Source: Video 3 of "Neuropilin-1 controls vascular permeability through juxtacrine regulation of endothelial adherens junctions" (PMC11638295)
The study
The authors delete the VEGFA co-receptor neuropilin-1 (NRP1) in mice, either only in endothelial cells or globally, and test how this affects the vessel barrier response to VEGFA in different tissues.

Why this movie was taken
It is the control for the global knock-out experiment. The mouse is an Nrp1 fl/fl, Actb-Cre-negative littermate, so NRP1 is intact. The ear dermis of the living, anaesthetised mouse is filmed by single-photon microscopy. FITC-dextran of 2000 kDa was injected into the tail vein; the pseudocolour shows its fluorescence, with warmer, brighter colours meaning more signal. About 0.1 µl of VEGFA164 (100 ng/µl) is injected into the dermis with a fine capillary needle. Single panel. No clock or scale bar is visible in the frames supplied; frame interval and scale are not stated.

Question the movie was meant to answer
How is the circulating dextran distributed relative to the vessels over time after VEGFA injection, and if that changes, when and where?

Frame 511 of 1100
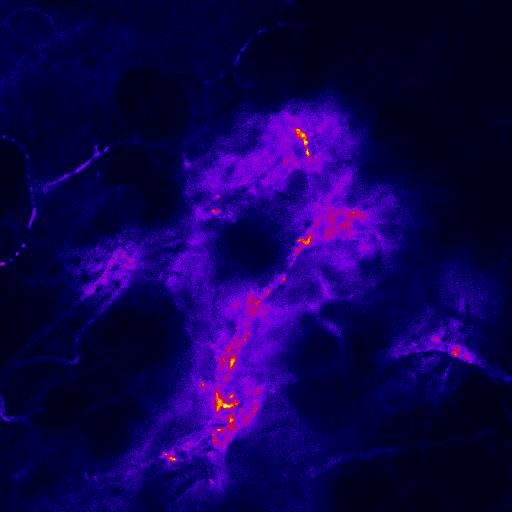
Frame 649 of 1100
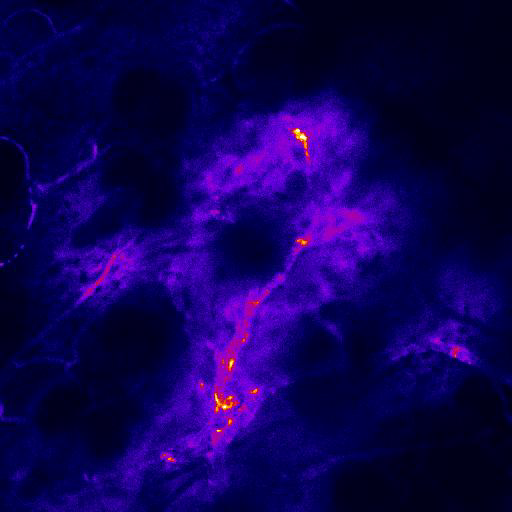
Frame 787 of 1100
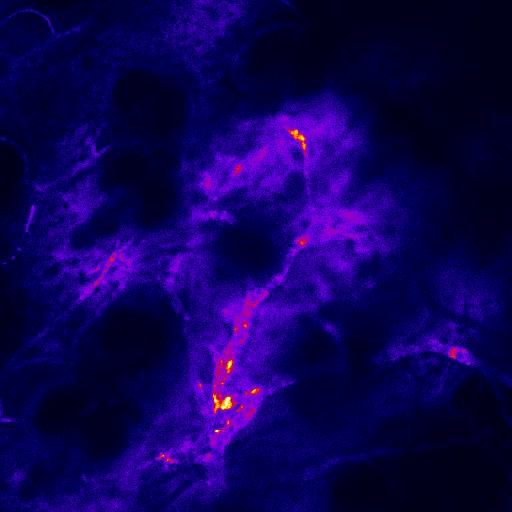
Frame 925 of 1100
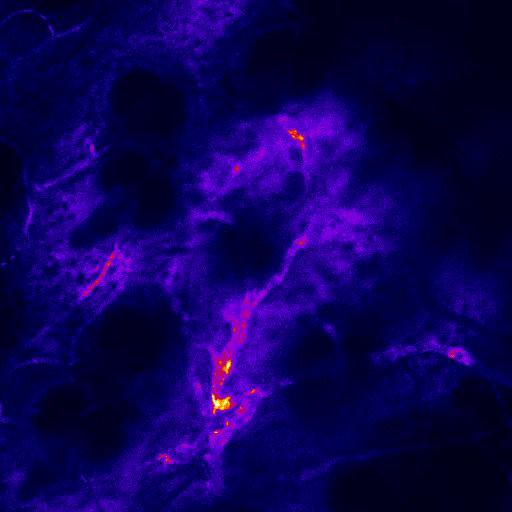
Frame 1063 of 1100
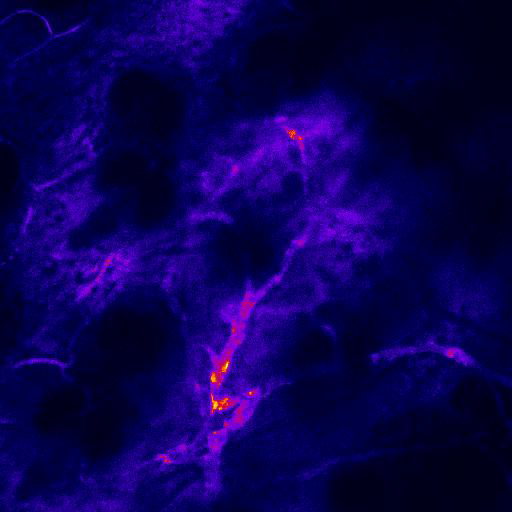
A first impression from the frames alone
A capillary segment upstream or downstream of the first leak site becomes brighter than the plasma in the main vessels. Frames: separate beads appear by about frame 408, merge into an irregular clump by about 565 to 659, then fade slowly. A thin line continues from the clump toward the fine-vessel cluster, clearest at frames 753 to 787, and at frame 126 a beaded capillary already ran along this course. The clump becomes brighter than the wide trunk was at frame 1, although a thin capillary should look dimmer when plasma tracer is equal. Knowledge: leaky vessels lose plasma water, which can pack red cells and slow flow. Inference: in a slowed capillary, water may escape faster than the 2000 kDa dextran and concentrate it, so the segment could mark local haemoconcentration and stasis. Dextran caught in a platelet or fibrin plug, collected in the wall, or taken up by a perivascular cell are alternatives. A focus change could add to the rise.

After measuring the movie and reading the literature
Bright motionless dextran collects in one leaking capillary
After VEGFA was injected into a mouse ear, dye in or around one short stretch of one fine capillary became about five times brighter than before and stayed in place, but the movie cannot say whether the dye is packed inside the vessel or trapped in its wall.

The tests that would settle the cause cannot be run on this movie: it has one channel, one plane, no wall marker and no labelled red cells. What follows concerns one segment of one capillary in one mouse.

A thin capillary drops from a small arch toward the cluster of fine vessels where leakage is first conspicuous. Early on it carries broken, moving streaks of dextran, as expected when red cells pass in single file. Later a short piece below the arch turns into bright standing beads, then a clump, then fades. The first reader's description holds.

Decoded to grey levels, the piece reads 34-51 while in focus before the leak, 59 at frame 373, 238 at 441 and 248 at 649, falling to 129. The climb is smooth and avoids the frame jumps, while the neighbouring arch stays at 57-70. Focus drift helps the segment reappear but does not explain five times its sharpest earlier value.

Motion is suggestive only. Flowing capillaries flicker 4 to 11 times more than equally bright pixels; the late clump scores 1.05 and the capillary below it 1.07 at 441-510. But capillaries on the left also fall, from 4.05 to 1.24, without forming a clump, and the segment already looked steady when merely out of focus. Stopped flow is possible, not shown.

Concentrated plasma is not shown either. The late clump is 6-10 pixels wide against about 4 for the earlier capillary: a dilated lumen, or dextran held in or outside the wall. In MOESM9 a similar standing spot lies beside a stretch flickering at 3.99, though the loop above it scores only 1.36. Comparison with the wide trunk is weak, because a junction read up to 249 early, at frames 95-149.

I favour retention in or beside the wall at a capillary leak site (about 45%) over stalled, concentrated plasma (about 30%).

The keyword search of the source paper found no remark on this. Fig. 2C shows the same field at 200 s, before the clump appears; the paper counts leakage sites and rates. Slowed, dilated capillaries after VEGFA in this same preparation are published (PMC6048163). What remains new is small: a local, standing segment brighter than its own earlier plasma, with bright standing spots seen clearly in one of five other movies, partly in a second, and insensitively tested in three.

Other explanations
(1) Stalled, concentrated plasma in the lumen (the first reader's reading), about 30%. For: beads 2-4 px wide on the vessel axis, moving streaks before and none after, flicker 1.07 in the same capillary below. Against: growth beyond the former lumen line; flicker also falls in capillaries elsewhere, where no clump forms; the same capillary below keeps contrast of only 7-11, so any concentration is very local; no measure of water loss.
(2) Platelet/fibrin plug or uptake by a perivascular phagocyte, about 15%. For: compact irregular clump. Against: onset within tens of frames is quick for cell uptake; no marker.
(3) Focus change alone, about 10%. For: the upper arch limb, sharp at 221-373, fades as the segment emerges; the field drifts a few px. Against: in-focus pre-leak maximum about 51 and no frame jump during the rise. Focus probably adds part of the climb from about 25 to 60.

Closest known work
PMC6048163 (Honkura 2018; opened, passages read) is nearest: same ear dermis, intradermal VEGFA164 and 2000 kDa FITC-dextran; leakage, capillary dilation of about threefold and a marked fall in capillary red-cell velocity, still below baseline at 30 min. Left as new: only the local, standing segment brighter than its own earlier plasma, not found in the passages read. PMC9348850 (opened, passages read): same assay with histamine, capillary leakage sites, no flow-stop or bright-bead report in those passages. PMC4497677 (not opened; opening seen): histamine increases flow. A paper on non-uniform plasma leakage raising local haematocrit, recalled from memory, was searched for and not found here; a lead only.

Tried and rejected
Saturation: rejected, few clipped pixels. Spliced frame or jump: the jumps at 131, 189 and 289-291 do not coincide with the rise at 391-441. Whole-field gain change: rejected, the arch ROI stays at 57-70 while the segment quadruples. Focus alone: unlikely, given the in-focus pre-leak maximum of about 51. Halo alone: local median only about 58. Trunk at frame 1 as plasma standard: unfair, depth differs and a junction reached 249 early. Flicker as proof of stasis: rejected as non-specific, since flicker falls elsewhere and defocus mimics it. Flow direction: streaks at 160-187 suggest motion toward the arch, but keeping every second frame allows aliasing, so upstream or downstream stays open.

